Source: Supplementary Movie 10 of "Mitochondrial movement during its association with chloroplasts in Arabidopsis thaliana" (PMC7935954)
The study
The authors use confocal laser-scanning microscopy to film and track mitochondria in Arabidopsis thaliana leaf mesophyll cells, mainly in isolated protoplasts. They measure speed, changes of direction and distance travelled, and test what the cytoskeleton and the chloroplasts have to do with the movement.

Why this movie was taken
It is a close-up for looking at mitochondria together with chloroplasts. The plants are transgenic and carry MTS-Citrine, a yellow fluorescent protein targeted to mitochondria (shown green); magenta is chlorophyll autofluorescence and marks chloroplasts. Overlap of the two looks pale green to white. The text cites this movie with untreated protoplasts, so it is most likely an untreated mesophyll protoplast, but the available description does not state the treatment. Single panel, single view; white arrows are drawn on the images. There are 120 frames, 0.25 s apart, with a printed clock running from 0.00 to 29.75 s. Scale bar 2 µm.

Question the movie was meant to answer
Where are the mitochondria relative to the chloroplasts, and how, if at all, do they move over about 30 s?

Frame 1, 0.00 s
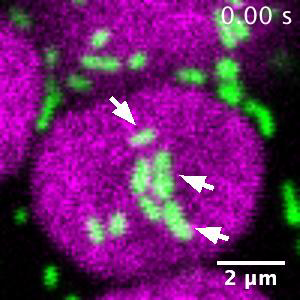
This is the thin layer of cytoplasm of a leaf mesophyll cell, most likely a protoplast, where large chloroplasts share a narrow space with many small mitochondria between plasma membrane and vacuole. In plant cells generally, mitochondria make directed runs mostly on actin filaments, driven by myosin XI; near mesophyll chloroplasts they are reported to shift to Brownian-type wiggling instead (PMC13012880). Closeness to chloroplasts is thought to help metabolite exchange, for example in photorespiration, where glycine is oxidised in mitochondria and the released CO2 can be refixed. The movie asks whether mitochondria beside a chloroplast stay with it, slide over it or leave.

At the start, the mitochondria occupy two settings. About seven short rods and ovals, roughly 0.7–1.4 µm long, lie across the face of one chloroplast nearly 7 µm wide, several clustered near its middle; the arrows pick out three of them. Their MTS-Citrine overlaps chlorophyll signal, which in a confocal section of finite thickness probably means they sit just above or below the chloroplast, in cytoplasm against its envelope, not inside it. Others line its rim and the gaps between neighbouring chloroplasts, including a curved one following the chloroplast edge. Closely abutting mitochondria could be touching, dividing or merely adjacent. One frame shows proximity, but neither attachment nor motion.

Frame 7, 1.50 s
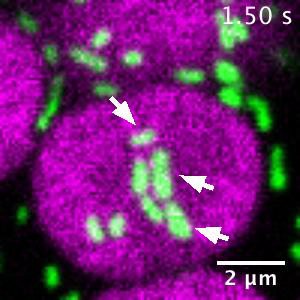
Mitochondria are moving independently, according to where they sit. A rod outside the chloroplast rim glides steadily about 1.1 µm in 1.5 s (roughly 0.75 µm/s), closing on the rim and on the curved mitochondrion ahead, while further mitochondria enter the field behind it. This sustained, directed run fits myosin XI hauling along actin, although the tracks are unlabelled and local streaming could contribute.

In the cytoplasm near the neighbouring chloroplast, a small oval covers about 0.8 µm while the rod beside it shifts about 0.4 µm the opposite way and tilts. Opposite movements so close together rule out whole-cell drift and argue against one uniform current.

The mitochondria across the chloroplast face, including the three marked ones, keep their arrangement and shift no more than about 0.1 µm. They are probably held against the envelope, by tethering, confinement or a pause, but 1.5 s is too brief to distinguish these. The curved mitochondrion at the rim only bends and retracts slightly.

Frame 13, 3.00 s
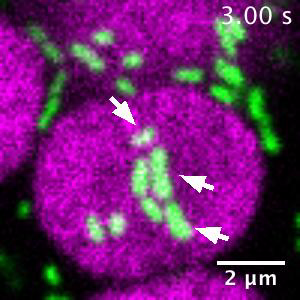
The rod travelling along the chloroplast rim has caught up with the curved mitochondrion ahead of it, and the two now lie end to end. Its run is less steady than I described: it slows to roughly 0.3 µm/s, then covers most of about 1 µm in the last 0.75 s, at roughly 1.1 µm/s. Such changes of pace fit intermittent myosin XI engagement on actin, though unlabelled tracks leave local flow possible. The curved mitochondrion straightens before contact, so probably it is pulled or shifted itself, not merely pushed. Their MTS-Citrine signals join by 3.00 s, but one label cannot separate contact from membrane fusion.

Near the neighbouring chloroplast, a small oval moves about 0.6 µm, mostly between 2.0 and 2.5 s, then stops and tilts: a run followed by a pause. Meanwhile the marked mitochondria across the chloroplast face keep their places through 3 s, strengthening the case for local restraint without distinguishing tethering from confinement or a long pause.

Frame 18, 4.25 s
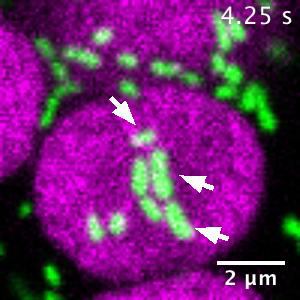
Mitochondria are streaming along the chloroplast rim as a loose file while those across its face stay put. The trailing rod, which had met the curved mitochondrion end to end, advances another 0.6 µm or so and slides alongside it instead of lengthening with it. That favours contact over the fusion I left open.

Further ahead on the rim, one elongated MTS-Citrine body stretches and then parts by 3.75 s. Its leading piece runs about 1 µm over the interval and its rear piece lags. This could be fission under traction, but two overlapping mitochondria pulling apart would look the same. The rod ahead of it travels the same way, about 0.7 µm, and both are fastest in the last 0.25 s. A shared actin track with myosin XI, or locally entrained flow, would explain that coordination.

On the opposite flank, mitochondria converge into a branched-looking chain, with no proof of joining. The three marked mitochondria still hold position, so passing traffic does not sweep them away.

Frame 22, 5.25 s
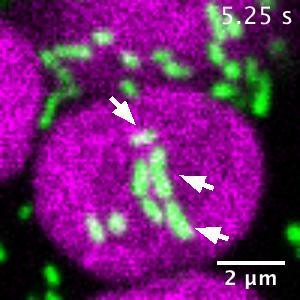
Two mitochondria that had been running along the chloroplast rim stop and fold onto each other, switching from transport to local shuffling. The leading rod and the piece behind it advance together only about 0.3 µm more, mostly by 4.50 s, then overlap, open and reorient almost in place between the chloroplasts. In mesophyll, such a shift from directed runs to wiggling beside chloroplasts is known (PMC13012880); loss of myosin grip or a crowded channel could produce it here.

Farther back, another mitochondrion moves about 0.4 µm onto the neighbouring chloroplast while the two bodies nearest it barely move. Separate engagement with actin by each organelle would explain this better than one uniform flow.

At the rear, the abutting pair comes apart: one mitochondrion dims as it moves ahead, probably leaving the focal plane, while its bright partner swings upright and advances about 0.5 µm. Their separation further supports contact rather than fusion. Nearby on the opposite flank, a rod pivots and meets the tip of the branched-looking chain, which bends; membrane joining remains unproven.

The three marked mitochondria and their neighbours still shift by about 0.1 µm or less, so restraint now extends beyond 5 s.

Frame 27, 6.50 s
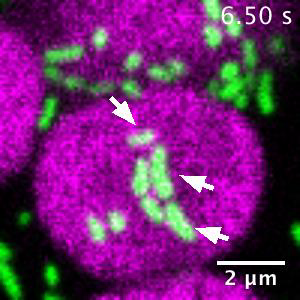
The branched-looking chain between the chloroplasts comes apart, with one arm drawn out along the narrow gap. Its dim, thin tip runs about 1 µm along the marked chloroplast's edge, mostly in the first 0.75 s (roughly 1.3 µm/s), then slows beside a small oval mitochondrion. The lower rod is left behind by 5.75 s, and a narrow gap opens next to the upper rod by 6.50 s. Much of the chain was therefore probably contact between separate mitochondria. The beaded arm could be one mitochondrion stretched by myosin pulling at its tip, or several moving in file.

Nearby, the shuffling pair bunches, spreads into a line and draws together again without net travel. On the opposite flank, a mitochondrion moves about 0.5 µm farther over the neighbouring chloroplast, while those behind it bunch against the rim, again showing uneven transport rather than uniform flow.

The three marked mitochondria and their neighbours keep their places, extending the restraint to 6.5 s.

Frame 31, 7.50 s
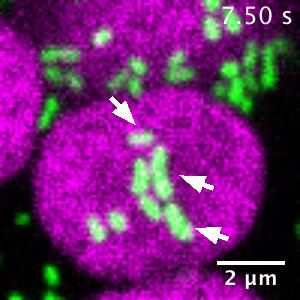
The beaded arm between the chloroplasts breaks up, leaving its rear beads in place while its front piece moves on about 0.5 µm. The gap opens between 6.75 and 7.00 s, and the front piece stops against the small oval mitochondrion ahead. This makes separate mitochondria travelling in file more likely, although fission of one stretched mitochondrion would look similar.

Transport remains selective. A rod outside the opposite rim advances about 0.75 µm in uneven steps toward the neighbouring chloroplast, while the bunch beside it only rearranges. On the far side of the marked chloroplast, a long mitochondrion leaves the field at very roughly 1–1.8 µm/s, slowing as it goes, and passes a nearly stationary oval. Such contrasts between close neighbours fit individual engagement with actin–myosin better than uniform streaming. The shuffling pair folds together and drifts about 0.4 µm, so it is not simply stationary.

The three marked mitochondria and their companions still hold their places, now for 7.5 s.

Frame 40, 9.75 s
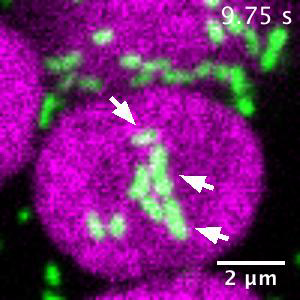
Mitochondria between the chloroplasts fall into line and form a chain roughly 4 µm long. The folded pair opens along the gap by 8.50 s and spreads from about 0.8 to 1.3 µm by 9.00 s. Meanwhile the rim bunch puts out an arm toward it, and by 9.75 s their MTS-Citrine signals meet while the bunch's far end stays at the rim. A shared actin bundle or the narrow cytoplasmic channel could align them. Earlier chains came apart, so contact remains likelier than fusion.

Nearby, two rods each advance about 0.5 µm toward the neighbouring chloroplast, one swinging to the opposite tilt, while on the far flank a small piece shifts similarly into the gap.

The mitochondria on the chloroplast face stay docked for 9.75 s but are not rigid: the lowest marked one turns more upright and its unmarked neighbour tilts, shifting by 0.1–0.2 µm, mostly after 9.00 s. They are probably restrained with some freedom to pivot, rather than fixed.

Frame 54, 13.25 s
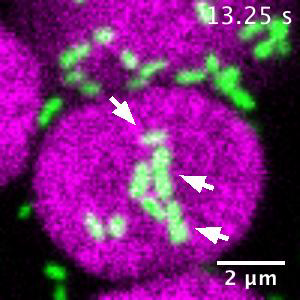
The chain between the chloroplasts comes apart within about 1.5 s, so the contact I saw at 9.75 s was probably transient association rather than fusion. A gap opens beside the rim bunch by 10.25 s. By 11.50 s one rod lies free, having crept about 0.4 µm toward the bunch, and then it stops. The small mitochondrion between them touches the bunch again, swings upright and detaches about 0.4 µm over the neighbouring chloroplast by 12.00 s. It then drifts partway back into contact by 13.25 s. Such brief excursions and reversals fit competing pulls on actin, slack tethering or undirected wiggling better than steady flow. On the opposite flank, a paired body tilts sharply between 11.50 and 12.00 s, with little net travel.

The mitochondria on the chloroplast face still stay on it, but the uppermost marked one creeps sideways about 0.3 µm, its largest shift so far, while the unmarked pair nearby keeps its place. This independent creep suggests a loose hold on individual mitochondria rather than one rigid anchored cluster.

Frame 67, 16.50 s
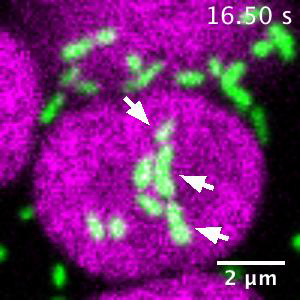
The mitochondria on the chloroplast face are held loosely enough to pivot and regroup, yet none leaves in this interval. The uppermost marked one creeps another 0.2 µm by 13.75 s, then swings from lying crosswise to nearly in line with the long marked mitochondrion, mostly between 14.25 and 15.50 s, ending about 0.4 µm from where it began. The other two marked mitochondria barely shift. An unmarked neighbour rounds up, and a gap opens below it by 16.50 s, so that contact was probably not fusion. Turning with so little travel resembles the Brownian-type wiggling known for mitochondria near mesophyll chloroplasts (PMC13012880), which would need no motor; a flexible tether or weak actin pulls in a confined layer could also allow it.

At the rim, the bunch opens by 14.25 s into a small mitochondrion, a rod and a lower oval; rod and oval then meet again by 16.50 s, with little net travel. Ahead of them, a dim elongated mitochondrion brightens almost in place against the rim, more likely rising into the focal plane than running along it. Transport there is largely paused, so long runs and local shuffling alternate on the same rim.

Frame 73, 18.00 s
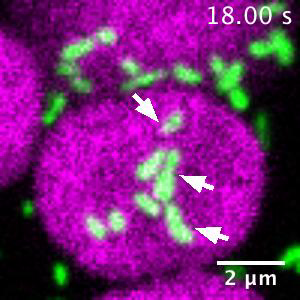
The uppermost marked mitochondrion leaves the cluster but stays over the chloroplast. It hardly moves until about 17.25 s, then travels some 0.3 µm toward the rim in 0.75 s (roughly 0.4 µm/s) and tilts, opening a gap of about 0.4 µm from the long marked mitochondrion. Their end-to-end alignment was therefore probably neither fusion nor a firm link. A short actin–myosin pull, release of a flexible hold, or a large swing of unpowered wiggling could produce this delayed start.

Its neighbours respond differently: the unmarked oval beside the long mitochondrion pivots until its upper end meets it, the long one kinks, and the lowest marked one curves slightly. One of the separate pair creeps about 0.2 µm. This local, uneven remodelling again argues against a rigid anchor or whole-chloroplast drift.

At the rim, the bunch rearranges almost in place, its lower arm rounding up while its small upper member touches it. The mitochondrion that had brightened there dims again with little travel, supporting movement through the focal plane.

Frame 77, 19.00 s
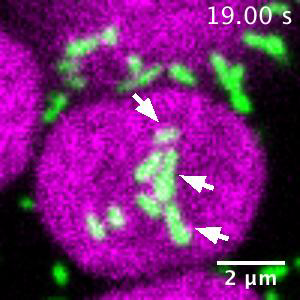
The uppermost marked mitochondrion reverses and comes back toward the cluster, so the departure I described at 18.00 s was a brief excursion. It moves back about 0.4 µm, fastest at first (roughly 0.7 µm/s) and slowing by 19.00 s, while swinging crosswise; its gap to the long marked mitochondrion narrows to about 0.2 µm. A fast return that slows is what recoil on an elastic tether would look like, but an opposing actin–myosin pull or a chance swing of confined, unpowered wiggling remains possible, and the excursion is too short to choose. Its neighbours stay in place: the lowest marked one merely straightens and the separate pair tilts slightly.

Off the face, traffic resumes. A mitochondrion beyond the chloroplast's far edge advances about 0.5 µm toward the gap below it, mostly after 18.75 s, with others appearing behind it. At the rim, the bunch stretches into a Y with little net travel, and the dimming mitochondrion disappears almost in place, consistent with leaving the focal plane.

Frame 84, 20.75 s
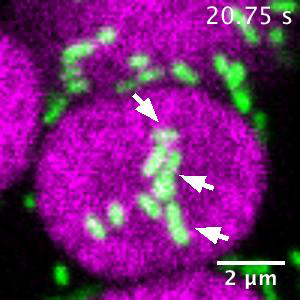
The cluster on the chloroplast face closes up again because a neighbour moves toward the uppermost marked mitochondrion, which itself stops near its 19.00 s position. The unmarked oval slides and turns along the long marked mitochondrion by about 0.25 µm, and its tip meets the uppermost one by about 20.00 s. The halt would fit either a tether gone slack or a motor pause, so it does not settle the recoil question. The lowest marked mitochondrion and separate pair barely move, so restraint on the face remains loose and individual.

Outside the rim, an elongated body shifts about 0.25 µm, then parts by 20.00 s into a rod over the neighbouring chloroplast and a small oval; fission and separation of abutting mitochondria look alike here. The Y-shaped bunch becomes more beaded almost in place, its upper arm briefly parting and touching again. Below it, another mitochondrion brightens with little travel, probably rising into focus. Beyond the far edge, one advances about 0.5 µm into the gap, so long-range traffic continues around the docked group.

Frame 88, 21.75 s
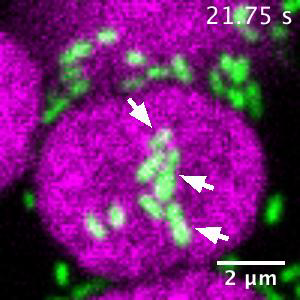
A mitochondrion makes the fastest clear run so far, leaving the gap below the marked chloroplast and passing its flank without docking. It hardly advances until 21.00 s, turning from crosswise to oblique, then covers about 1.7 µm by 21.75 s, reaching roughly 2.8 µm/s between 21.25 and 21.50 s and already slowing after that. Its path curves with the chloroplast but leaves a space of about 0.3 µm beside the rim. Myosin XI on an actin track, or a strand carrying local flow, could power this; being near a chloroplast evidently does not ensure capture.

Farther along that flank, the mitochondrion that brightened at 20.75 s now travels about 0.7 µm and draws alongside the Y-shaped bunch. A piece beside the bunch appears abruptly at 21.75 s, probably separating from it or entering focus.

On the face, the uppermost marked mitochondrion pivots from crosswise to oblique, while the unmarked oval slips back about 0.15 µm. Both stay with the cluster, and the lower marked ones barely move: loose retention persists beside fast transport.

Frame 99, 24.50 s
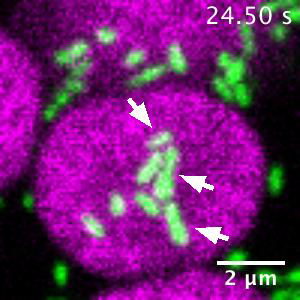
The fast mitochondrion brakes beside the chloroplast, so the run I described at 21.75 s was a burst. It advances about 0.3 µm by 22.25 s, then nearly stalls until 23.50 s while swinging to the opposite tilt, and moves on about 0.4 µm by 24.50 s. It stalls with a space of about 0.2–0.3 µm from the rim, so this looks less like docking than loss and recovery of myosin grip on actin; turning without travel would also fit the run-to-wiggle switch reported near mesophyll chloroplasts (PMC13012880).

Ahead of it, the mitochondrion that had drawn alongside the rim bunch probably passes on, running roughly 1.8 µm onto the neighbouring chloroplast as it dims; the bunch stays and compacts. Between the chloroplasts, two small bodies line up into a rod about 1.2 µm long. Fusion is possible, but end-to-end contact would look the same.

On the face, the uppermost marked mitochondrion turns crosswise again by 22.25 s and stays put. One of the separate pair creeps about 0.3 µm from its partner, mostly after 23.00 s. Loose, individual retention thus lasts to 24.5 s.

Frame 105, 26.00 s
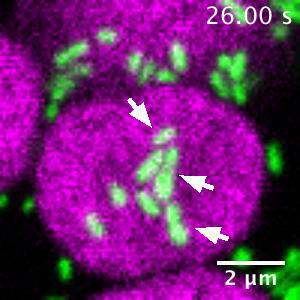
The rod that had assembled between the chloroplasts comes apart, so the fusion I left open at 24.50 s now looks less likely than transient end-to-end contact. It shortens and bends from about 25.00 s, then opens into a dim oblique piece and a small oval by 26.00 s, though fission would look similar. Beside it, a small mitochondrion turns upright with little travel, so neighbours here reorient separately.

The formerly fast mitochondrion now creeps along the marked chloroplast's flank at roughly 0.4 µm/s, about 0.6 µm in all, with a brief halt near 25.25–25.50 s. Its space from the rim narrows to about 0.15 µm, near the resolution limit, so contact can no longer be excluded. Weak or intermittent actin–myosin engagement could make it this slow, and so could drag against the envelope. The rim bunch ahead loosens into separate lobes almost in place.

On the face, the uppermost marked mitochondrion edges about 0.2 µm from the long one, which now shows a notch; this may be a constriction or two overlapping mitochondria, with no division shown. One of the separate pair moves about 0.25 µm, mostly after 25.00 s, while the lowest marked one stays put. Retention remains loose and individual.

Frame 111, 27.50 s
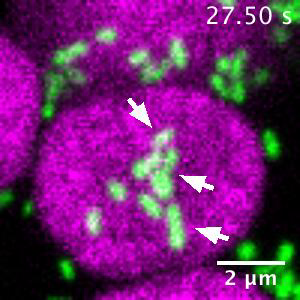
The formerly fast mitochondrion keeps creeping along the marked chloroplast's flank, about 0.4 µm at roughly 0.3 µm/s, without being captured. It stays about 0.15 µm from the rim, too close for this image to rule out sliding contact. That low speed, beside its earlier burst, again suggests weak or intermittent actin–myosin engagement, or drag against the chloroplast. Behind it, two mitochondria below the chloroplast shift only about 0.2–0.3 µm.

Between the chloroplasts, the dim piece and small oval come together again by 26.75 s as a curved chain, which then bends into a V reaching the upright rod, while the small mitochondrion beside them swings from upright to crosswise. Repeated parting and rejoining favours reversible contact, although fusion cannot be excluded. The rim bunch stays put; a dim body beside it becomes distinct, by separating or entering focus.

On the face, the uppermost marked mitochondrion pivots back and forth and ends oblique, its gap to the cluster nearly closed. The unmarked oval leans and overlaps the long one, whose notch persists without visible division. One of the separate pair turns upright by about 27.00 s. All remain on the chloroplast, so retention still permits rotation.

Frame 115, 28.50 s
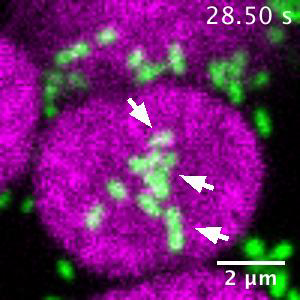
The formerly fast mitochondrion regains speed along the marked chloroplast's flank, so the creep at 27.50 s was a slow phase rather than the end of its run. It advances only about 0.1 µm per frame until 28.00 s, then jumps roughly 0.35 µm in 0.25 s (about 1.4 µm/s) and slows again, ending about 0.7 µm on and nearing the rim bunch. Such stop-and-go over one second fits intermittent myosin grip on actin, although fluctuating local flow remains possible.

The bunch ahead compacts almost in place, while the body beside it brightens with little travel, probably rising into focus. Between the chloroplasts, the small mitochondrion turns upright and meets the V, which keeps a thin link to the upright rod; one label cannot show whether membranes join.

On the face, the uppermost marked mitochondrion turns more crosswise and its gap to the cluster reopens. The unmarked oval also turns crosswise, and one of the separate pair tilts. The lower marked ones hardly move, so retention remains loose and individual.

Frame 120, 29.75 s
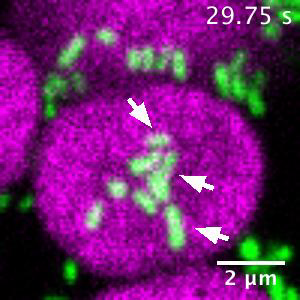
The formerly fast mitochondrion catches the rim bunch as the movie ends. It advances about 0.6 µm, slowing after 28.75 s while turning upright, then tilts along the rim and touches the bunch by 29.50 s. Loss of actin–myosin grip or crowding by the bunch could explain this slowing, and contact does not show capture or fusion.

Between the chloroplasts, the V straightens abruptly by 29.00 s and resolves into a row of about four short bodies by 29.75 s, probably separate mitochondria that had overlapped. On the opposite flank, a rod steepens, meets the rim group and parts from it by 29.75 s, another reversible contact.

On the face, the uppermost marked mitochondrion edges about 0.1 µm toward the cluster, one unmarked neighbour slips slightly away from the lowest marked one, and none leaves. Over nearly 30 s, then, this group pivots and shuffles on its chloroplast while others travel past. That supports local, loose retention, but cannot distinguish tethering from confinement.

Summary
In this mesophyll cell, most likely a protoplast, thin cytoplasm around the chloroplasts holds both travelling and retained mitochondria. Seven lie across one chloroplast's face and all are still there at 29.75 s, while others run along its rim or through the gaps. The travellers stop and go: one bursts to roughly 2.8 µm/s by 21.50 s, stalls, creeps, then meets the rim bunch at 29.50 s. Neighbours often move differently, which suits individual myosin XI pulls on actin better than uniform flow, though neither was labelled.

The face group barely shifts at first. From about 9 s its members pivot, and the uppermost marked one makes a brief excursion and returns (17.25–19.00 s). One of the unmarked pair ends about 1 µm from its starting place, so retention permits slow creep. Turning in place on a chloroplast resembles the Brownian-type wiggling to which mitochondria shift from actin-dependent runs near mesophyll chloroplasts (PMC13012880), so these movements need not be motor-driven. Chains form between chloroplasts and come apart within seconds, probably contacts rather than fusions. Staying near chloroplasts could aid photorespiratory exchange, which this movie does not measure.

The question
The movie answers this partly. Mitochondria lie over the chloroplast face, along its rim and between chloroplasts. The frames at 0.00, 6.50, 16.50, 24.50 and 29.75 s show the face group staying on its chloroplast: the lowest marked mitochondrion shifts only about 0.2 µm net, the uppermost about 0.5 µm, with turning. Frames from 20.75 to 21.75 s show fast passage along the flank; 22.25–29.75 s show stalling, creeping and renewed movement. So proximity does not dictate immobility.

A single optical plane cannot show whether overlapping mitochondria touch the envelope, or on which side they lie; organelle contacts span some 10–80 nm, below confocal resolution (PMC9802074). Nor can it separate tethering from confinement or pausing, or motor pulls from passive wiggling, and the treatment is not stated.

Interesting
1. The uppermost marked mitochondrion moves off slowly and returns faster, slowing as it arrives. This could be recoil on an elastic tether, an opposing motor, or a chance swing while wiggling. Confidence is low, from one event. Optical tweezers could pull and release such mitochondria with and without actin disruption, with actin labelled.

2. The face group becomes more mobile after about 9 s. Its unmarked pair stays about 0.65 µm apart until about 18 s, then spreads to 1.05 µm, mostly after 23 s. The motion is clear; its cause is not. Holds may loosen spontaneously, or in response to laser light. Longer recordings of many chloroplasts at several laser doses would test this.

3. Mitochondria repeatedly line up, touch and part, as at 9.75–11.50 s and 24.50–26.00 s. Crowding or shared tracks could bring them together, and brief fusion remains possible. I am fairly confident that contact is reversible, less so that membranes stay separate. Photoconverting a matrix protein in one mitochondrion would show whether contents mix.

